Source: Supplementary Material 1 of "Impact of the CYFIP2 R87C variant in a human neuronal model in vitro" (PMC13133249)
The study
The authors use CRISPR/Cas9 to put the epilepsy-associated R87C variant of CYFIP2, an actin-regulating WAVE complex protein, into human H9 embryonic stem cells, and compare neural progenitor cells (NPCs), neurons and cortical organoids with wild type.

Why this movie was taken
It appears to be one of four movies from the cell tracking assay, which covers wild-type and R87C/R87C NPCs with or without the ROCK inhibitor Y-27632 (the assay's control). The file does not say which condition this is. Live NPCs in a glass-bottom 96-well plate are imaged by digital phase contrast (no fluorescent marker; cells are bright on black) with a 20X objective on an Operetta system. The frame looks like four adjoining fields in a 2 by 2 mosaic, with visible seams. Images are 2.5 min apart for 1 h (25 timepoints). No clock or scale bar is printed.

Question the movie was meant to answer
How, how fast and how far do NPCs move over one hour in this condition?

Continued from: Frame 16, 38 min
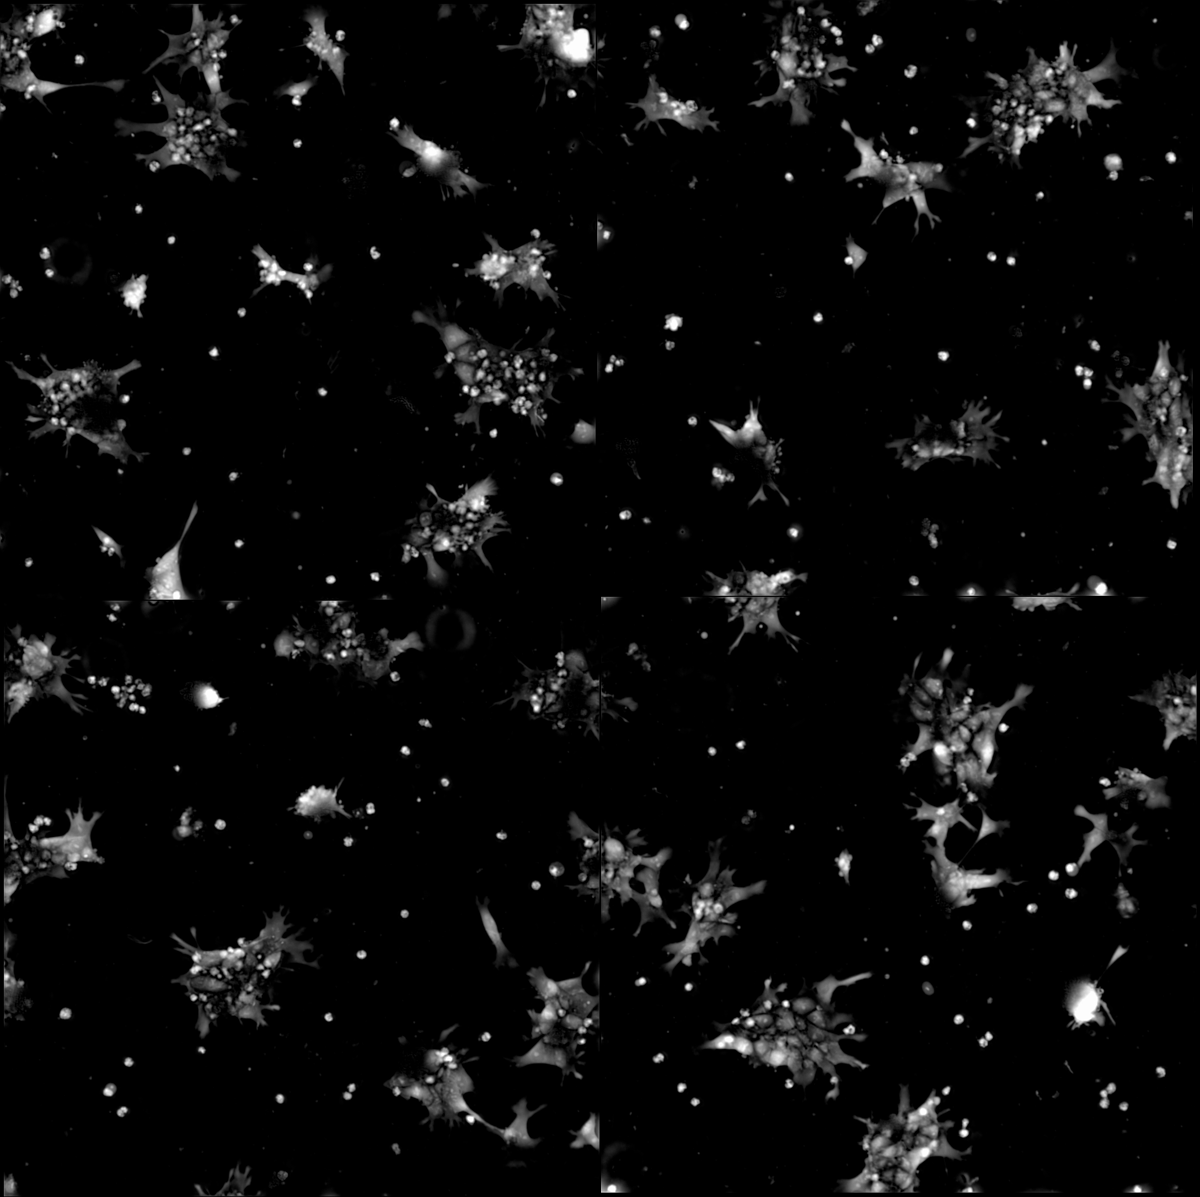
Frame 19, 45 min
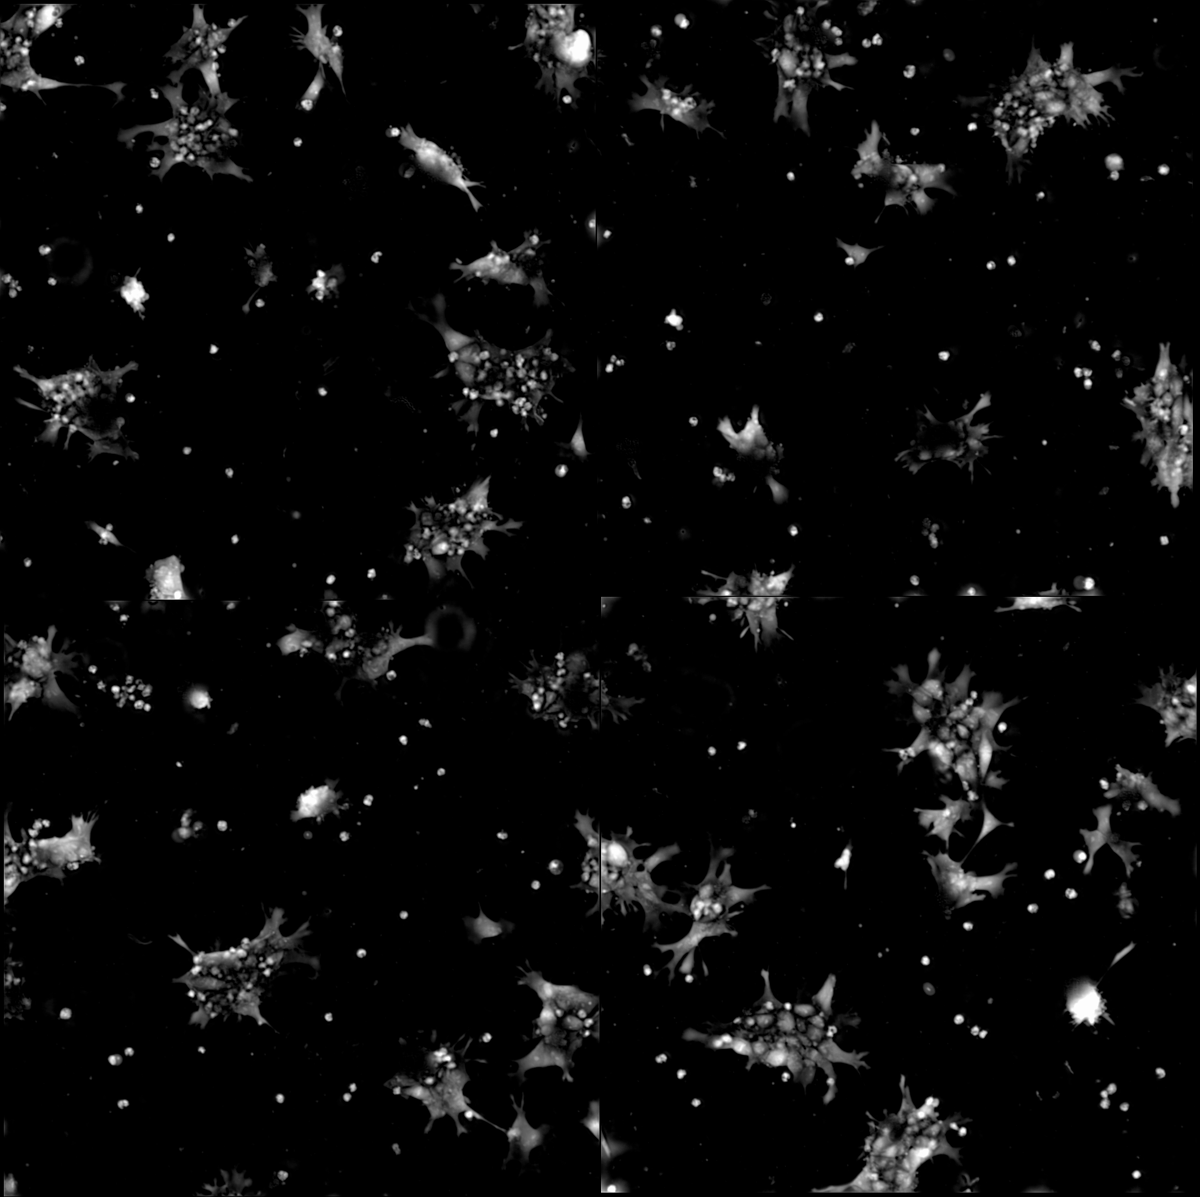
The progenitors are both splitting and joining, so adhesion and contraction are still redistributing cells locally more than dispersing them. In the upper-left field, the narrow-waisted cluster separates by 42 minutes. One part flattens and thins while the other becomes a compact body, probably because opposing pulls broke the weak junction and the two halves then settled into different balances of spreading and contraction. At the top of that field, the small cell approaching its neighbouring cluster makes contact by 40 to 42 minutes, remaking a thin link it had held briefly at 15 to 18 minutes.

Near the bottom of that field, a cell withdraws its long process between 40 and 42 minutes, again fast enough to suggest adhesion release under tension. The lone spindle in the lower-left field also shortens in that interval but stays flattened, so shortening need not mean full detachment. The cell that left the large upper-left-field island moves about another half body width away while re-spreading into a pointed shape, so its departure was more than passive recoil. Large islands remain anchored.

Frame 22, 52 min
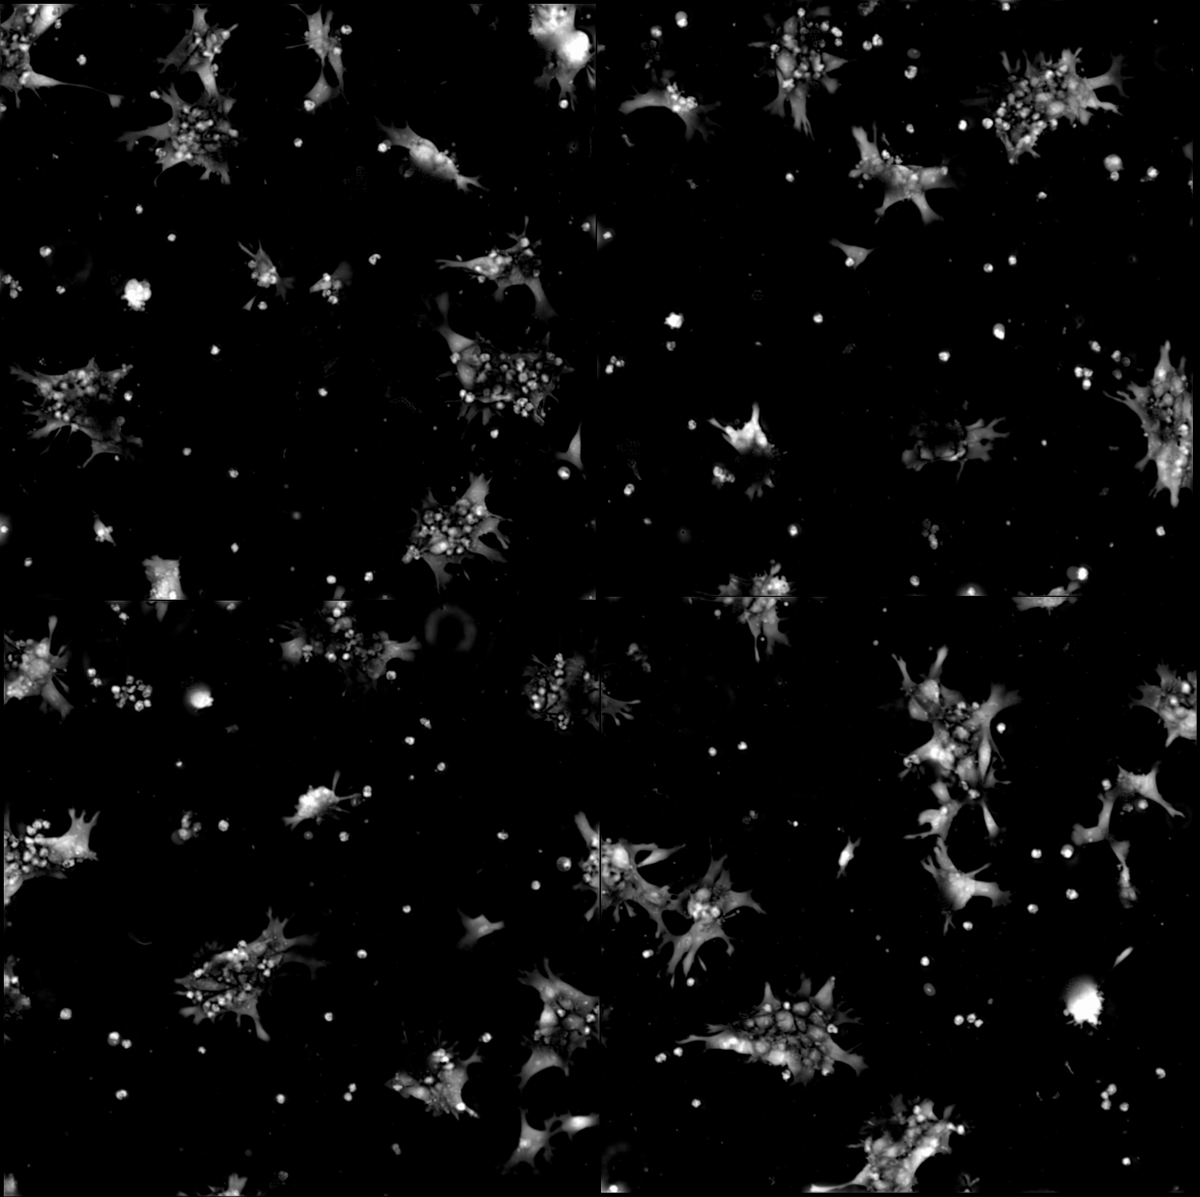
The progenitors are now exchanging partners: as one link lets go, a cell often gains another nearby. Below the close-up's large island, the triangular cell withdraws its thin tether between 48 and 52 minutes, while the lower chain cell pushes a prong up to its other neighbour. Near the bottom of the lower-left field, the forked cell loses its island bridge by 50 minutes and joins the cell that crossed the seam. That cell rounds up within 2.5 minutes, by 48, then elongates, still as one cell. At the far edge, the separated cells reconnect by about 48 to 50 minutes, and the forked one also reaches the small clump below, making a three-part chain. Protrusive probing probably makes these contacts, and tension tests which ones hold.

The cluster at the close-up's upper left drops its long upper arm between 50 and 52 minutes, another fast recoil, while its lower tail stays extended, so retraction is local to one arm. Near the lower right, the brightest mound had a club-ended process on a thin neck; the neck is still visible at 48 minutes but broken by 50. In the lower-left field, the bright contracted cluster re-spreads and sends out a side process. Large islands remain anchored, so connections change more than positions.

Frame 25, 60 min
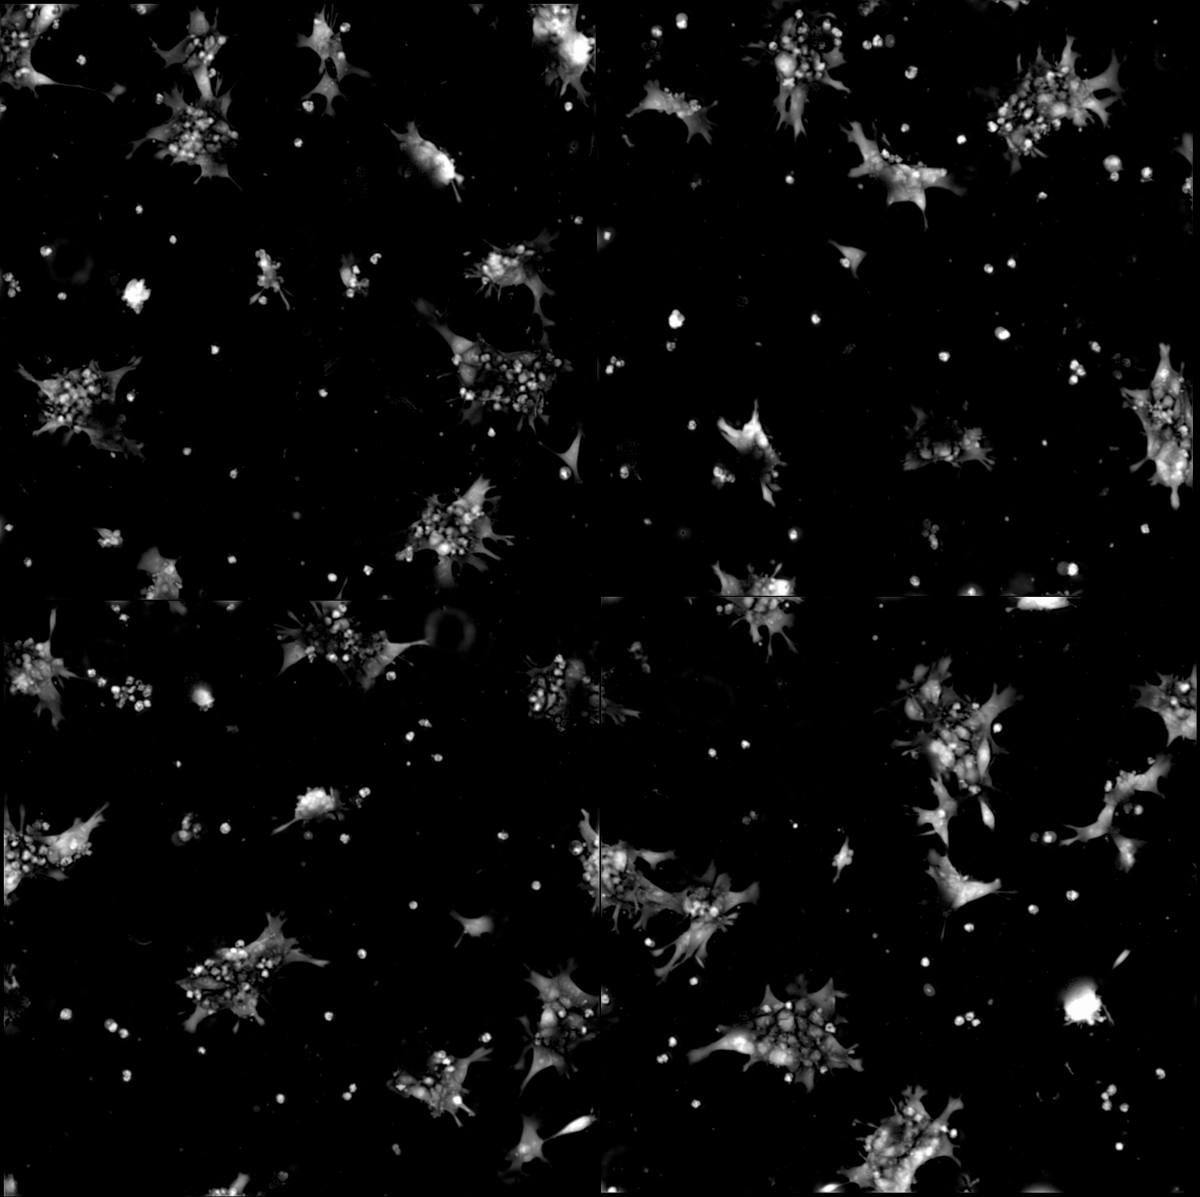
The progenitors finish the hour mostly remodelling in place, with one clear step of movement. In the upper-left field, the right-hand of two small neighbouring clumps has kept a fan spread on one side; between 55 and 58 minutes it contracts into the space beside that fan, about half a body width away, and is still there at 60. This is the classic sequence of protrusion, adhesion and rear retraction, probably WAVE-Arp2/3 pushing followed by myosin pulling. Its neighbour reverses instead, losing its upper prongs and growing spikes below. Nearby, a cluster drops its long arm between 55 and 58 minutes, another fast recoil.

The far-edge chain stays joined while its lower clump shortens toward the junction, so this contact now seems to bear tension. Its upper end pushes a fan back toward the island it left in the first 10 minutes but has not reached it by 60. Below the large island, the new prong's link appears to part by 60 minutes.

Large islands have stayed anchored throughout, so rapid edge turnover produced little net travel. Whether that reflects genotype or ROCK inhibition needs the companion movies.

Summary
Neural progenitors move by coupling WAVE-Arp2/3 protrusion at the front to myosin contraction and adhesion release at the rear, while junctions to neighbours resist dispersal. That molecular picture comes from other work; this unlabelled movie shows only its mechanical result. From 0 to 15 min, rim cells replaced fans and forks while large islands held position, the far-edge chain left its island and then broke, and a lone cell released its rear and jumped toward its fan. From 15 to 30 min, protrusions caught neighbours and contacts broke again: that chain rejoined by 20 min and parted by 30, while a cell at the central seam moved most of its body across it. Some processes recoiled within one 2.5-min interval, probably because adhesions failed under tension. From 30 to 45 min, one cell left the large island in the upper-left field and kept going, a small tailed cell there rejoined its neighbour, and a narrow cluster split. From 45 to 60 min, partners were exchanged, the far-edge chain rejoined, and one small clump stepped toward its fan. Large islands stayed anchored.

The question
The movie answers this partly. Progenitors moved by intermittent protrusion, attachment and retraction, with few sustained runs. Edges changed within 2.5 to 8 min, but most bodies made little net progress. After removing a downward drift shared by all four fields (about a third of a compact cell width), large islands and clusters shifted by a median of about a quarter of a cell width. The clearest movers were the seam-crossing cell over the hour and the island-leaving cell from 30 to 60 min, each nearly two cell widths. The lone cell in the lower-left field covered about five cell widths of centroid path, partly shape change, but ended only about one width away. Micrometre speeds need a scale, and these few cells are not a population average.

The file does not state the condition. Two of the three companion movies, which are also denser, show roughly two and a half to five times more thin, long processes per cell area than this one; the third resembles it. In another cell type, ROCK inhibition makes cells multipolar [PMC7380942], so this movie is perhaps untreated, but that is a guess confounded by density, and genotype remains open.

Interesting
Contacts are reversible. The far-edge chain is broken at 15 and 30 min but joined at 60, so progenitors may repeatedly test weak junctions. I am confident of the rejoining, less so of junction identity. N-cadherin imaging with traction measurements would test this.

Compact phases are not divisions here. The lone cell in the lower-left field becomes compact by 10 min and again near 28, and the seam-crossing cell does so near 10, 35 and 48 min; each re-spreads as one cell. Followed frame by frame, both fit repeated retraction, with good confidence, though stitching at the seam makes the second path less exact. Live nuclear and paxillin labels would test this. Such shape changes could also shift a tracked centroid without migration.

The brightest mound in the lower-right field grows a process from about 12 min, which is club-ended on a thread-like neck by 30. The neck is visible until about 48 min and broken from 50, leaving a spindle-shaped piece that stays in place. It could be a departing cell or a cytoplasmic fragment. Confidence in its identity is low, and a link too thin to see could remain. Nuclear and membrane labels would distinguish these.

